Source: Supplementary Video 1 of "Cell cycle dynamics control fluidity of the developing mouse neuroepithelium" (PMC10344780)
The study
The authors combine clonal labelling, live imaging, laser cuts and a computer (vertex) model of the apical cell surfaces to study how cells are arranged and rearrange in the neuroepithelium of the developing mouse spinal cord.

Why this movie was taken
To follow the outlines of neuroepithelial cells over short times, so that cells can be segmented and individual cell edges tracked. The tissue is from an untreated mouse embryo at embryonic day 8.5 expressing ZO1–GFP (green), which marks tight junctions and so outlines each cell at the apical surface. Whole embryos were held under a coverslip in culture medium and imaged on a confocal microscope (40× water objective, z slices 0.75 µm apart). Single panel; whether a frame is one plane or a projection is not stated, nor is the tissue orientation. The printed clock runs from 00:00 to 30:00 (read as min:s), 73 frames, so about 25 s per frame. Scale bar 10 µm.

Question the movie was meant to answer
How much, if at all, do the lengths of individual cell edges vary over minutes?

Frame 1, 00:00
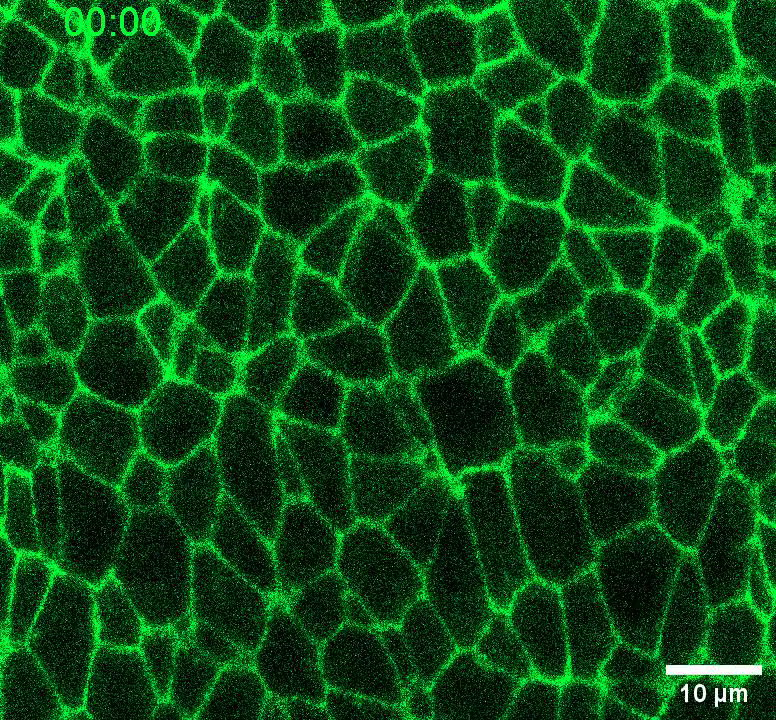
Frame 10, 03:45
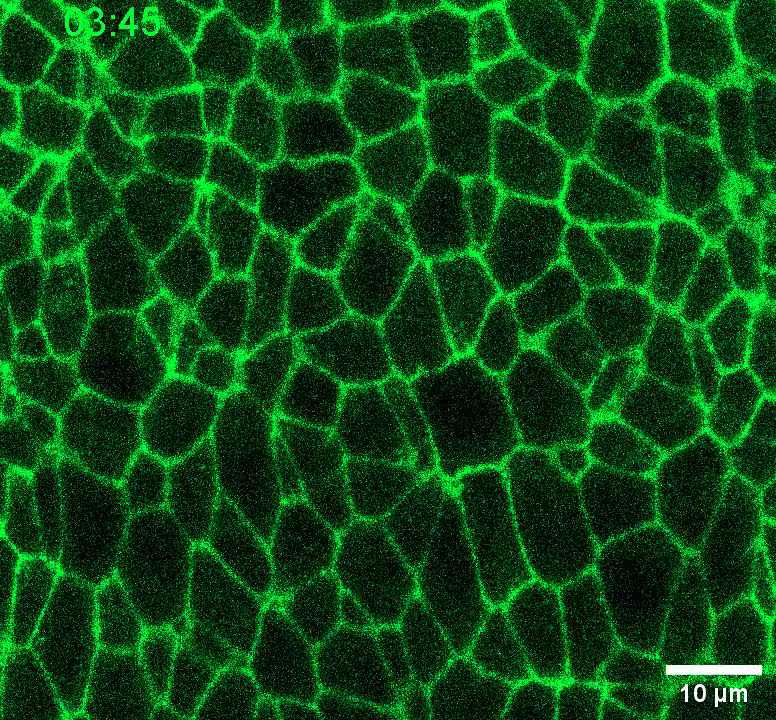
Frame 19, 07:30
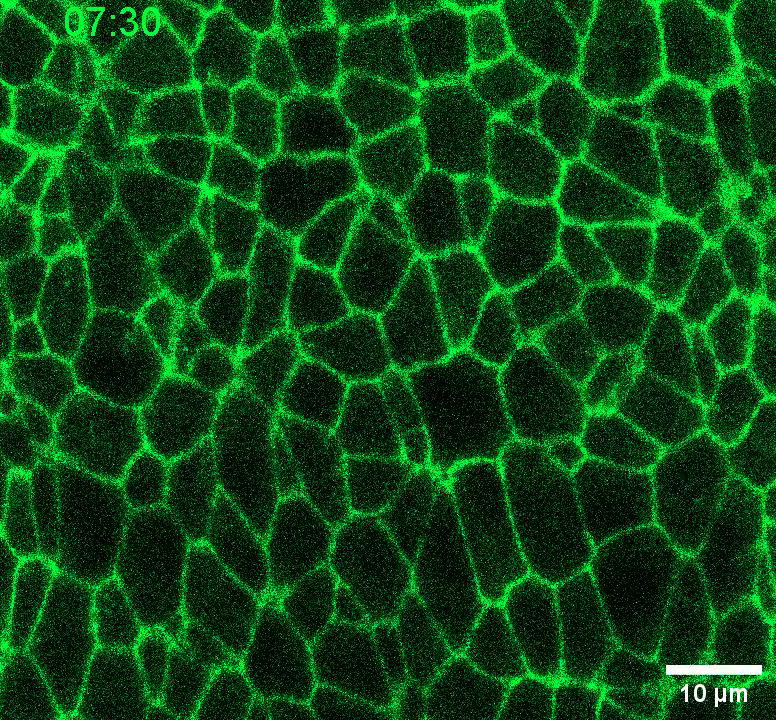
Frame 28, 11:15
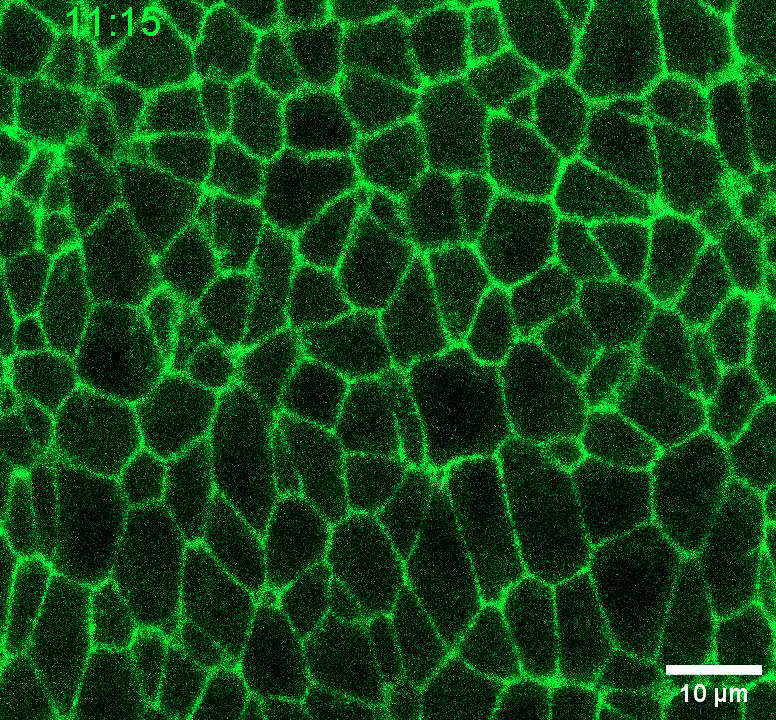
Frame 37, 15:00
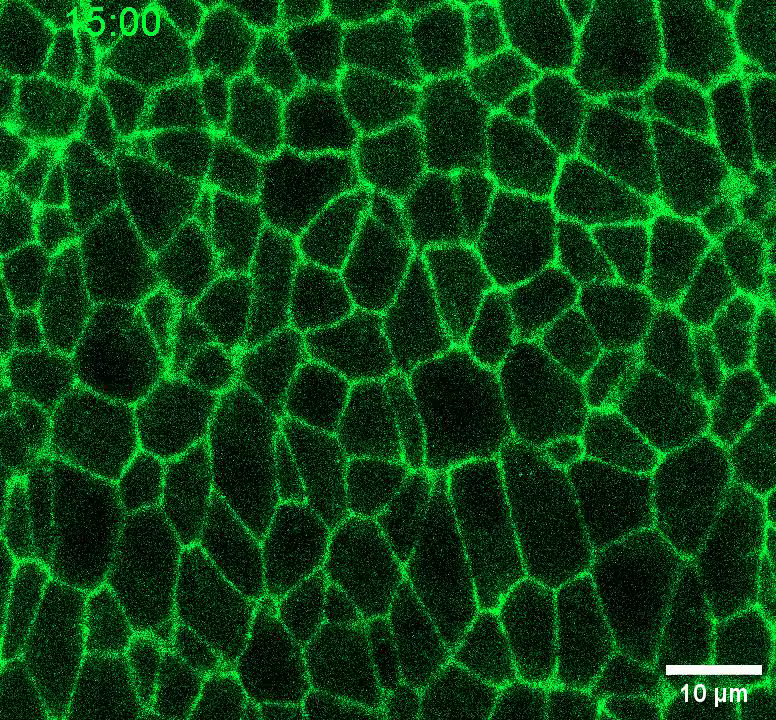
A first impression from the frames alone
An apparently uncounted neighbour exchange, coupled to apical constriction, builds one of the longest new edges. At 00:00 these four cells appear to meet at or very near one point. As the first constricting face withdraws, the cell beside the star node and the broad polygon gain a direct border. It is clear by 07:30 and still long at 15:00 and 30:00, by eye about 4-6 µm against 2-3.5 µm for the other new edges. The notes recorded only the lost contact, not the gained one. The edge lies roughly along the axis in which the sheet lengthens, which would change the two-against-two count of new-edge directions. The inference is that a whole face shrinking may drive larger and faster contact changes than tension fluctuation on a single short edge, so the sheet may have two routes to exchange.

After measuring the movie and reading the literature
Short existing cell border lengthens beside shrinking cell
In one live mouse neural plate, one short contact that two cells already shared stretched from about 1.8 to 4.6 micrometres in 15 minutes while the cell at its end lost more than half its surface; no change of neighbours was caught there, and most other fast-growing borders had no shrinking cell at their ends.

Two results against the finding come first. The neighbour exchange was not seen: the supposed lost pair, F and T, share no border in any of 26 listed frames. And the wider claim, that shrinking faces drive fast edge gain, failed its test here: only 1 of the 8 fastest-growing edges at 07:30 and 2 of 8 at 15:00 had end cells that shrank in sum, and the correlation over about 200 edges is not significant.

What remains is one edge in one embryo. In the upper left, a large face (F) withdraws from a meeting point with a cell by the bright ZO1 node (W), a broad polygon (P) and a tall cell (T). The W-P border grows from 1.8 um at 00:00 to 3.8 at 07:30, 4.6 at 15:00 and about 5 at the end, while F falls from 48 to 20 um2. It has the largest gain of 203 and 196 usable edges at 07:30 and 15:00. By 30:00 another edge has gained more, with end cells that grew.

I tested whether blur could fake the starting length. A true four-way point reads zero, with or without a bright spot, and none of 40 synthetic junctions of 1 um read 1.7 um. The border therefore existed at the first frame. An exchange before filming cannot be excluded, but this edge should not join the count of new edges.

The gain comes mainly from the vertex touching F, which retreats about 2.8 um. That is seen. The cause is untested. An end cell leaving a vertex nearly has to lengthen that edge; W, P and the cell above F all grow and could push; 1.2 um is gained after F has stopped; no firm lead of F over the edge was found; there is no z data for F's granular right lobe. Across the sheet, edge gain follows growth of the cells sharing the edge. The other movies cannot test any of this.

Total ZO1 on this edge stays within about 25% while density falls more than twofold; three control edges change by about 30% or less, but the shortening F-P edge did not keep its total. This is a lead only.

The source paper argues that cell area dynamics drive exchanges and shows a T1 beside a growing, non-dividing cell; its edge-length plot excluded edges near strongly fluctuating cells. In Drosophila, end-cell contraction is known to lengthen new edges. This is one mouse example of a known kind, with the exchange itself unseen.

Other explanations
(1) A true exchange within the movie, from a four-way point: contradicted by about 1.8 um at 00:00 and no F-T border. Under 5%.
(2) Resolution of an exchange or rosette begun before 00:00: the short bright bar fits; no earlier F-T contact is visible. About 35%, compatible with the best explanation; untestable without earlier frames.
(3) A long-lived edge that shortened earlier and is recovering: equally compatible with the data as (2).
(4) Focus or tilt: F's right lobe becomes a granular patch around frames 13-25 and there is no z data, so some of F's loss may be out of plane. Against it as the whole answer: summed local area 238-253 um2 to frame 37 (later 262-271), so neighbours gain what F loses. About 15%.
(5) Growth of W, P and the cell above F (15 to 25 um2 by frame 37) pushes F in: not excluded, and the sheet-wide correlation with flanking-cell growth favours it over end-cell shrinkage. About 35%.
(6) Segmentation artefact: same result at two smoothing scales and calibrated on synthetic junctions. Under 3%.

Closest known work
Nearest: PMC4775222 (opened), Drosophila germband: new edges lengthen as cells at their ends contract (143/220 cell-edge pairs, 65%) and as the cells sharing the edge grow (156/220, 71%); ablation shows end-cell contractility matters. Same geometry; differs in organism, in watching the exchange, and in causal tests. What is left as new here: one mouse example, with no exchange seen, plus the ZO1 dilution on that one edge.
PMC10344780 (source, opened): area dynamics drive T1s in mouse neuroepithelium; no measurement of an edge beside a constricting cell found in the parts read.
PMC10733383 (opened): Xenopus neural plate; isolated constricting cells make neighbours expand and elongate; its vertex model forbids T1s.
PMC10171865 (opened): ZO1-GFP mouse epiblast; constriction by asynchronous junction shrinkage, with tissue rearrangement.
PMC6115189 (opened): Xenopus neural plate junction shrinkage and new-edge growth with PCP protein intensity against length.
PMC5703647 (abstract only): fly neighbour exchange driven by junction length fluctuations.

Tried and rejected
First segmentation split W in two; merged. First synthetic calibration was unstable below 1 um; replaced. A first ZO1-total run returned nothing; rerun in a check. Lag analysis gave no firm lead. Gained and lost borders from the scan (9 gained, 5 lost by frame 73) were not checked by eye; the lost F-59 contact depends on my hand-placed patch label and is not counted. Not tested: sheet elongation axis and the two-against-two direction count (the edge lies at 71-93 degrees, close to vertical); whether other new edges are 2-3.5 um as the first reader said. By frame 73, 5 of the 8 largest gains had end cells that shrank in sum, against 1 of 8 and 2 of 8 at frames 19 and 37, so the sheet-wide evidence is weak and not a firm exclusion.

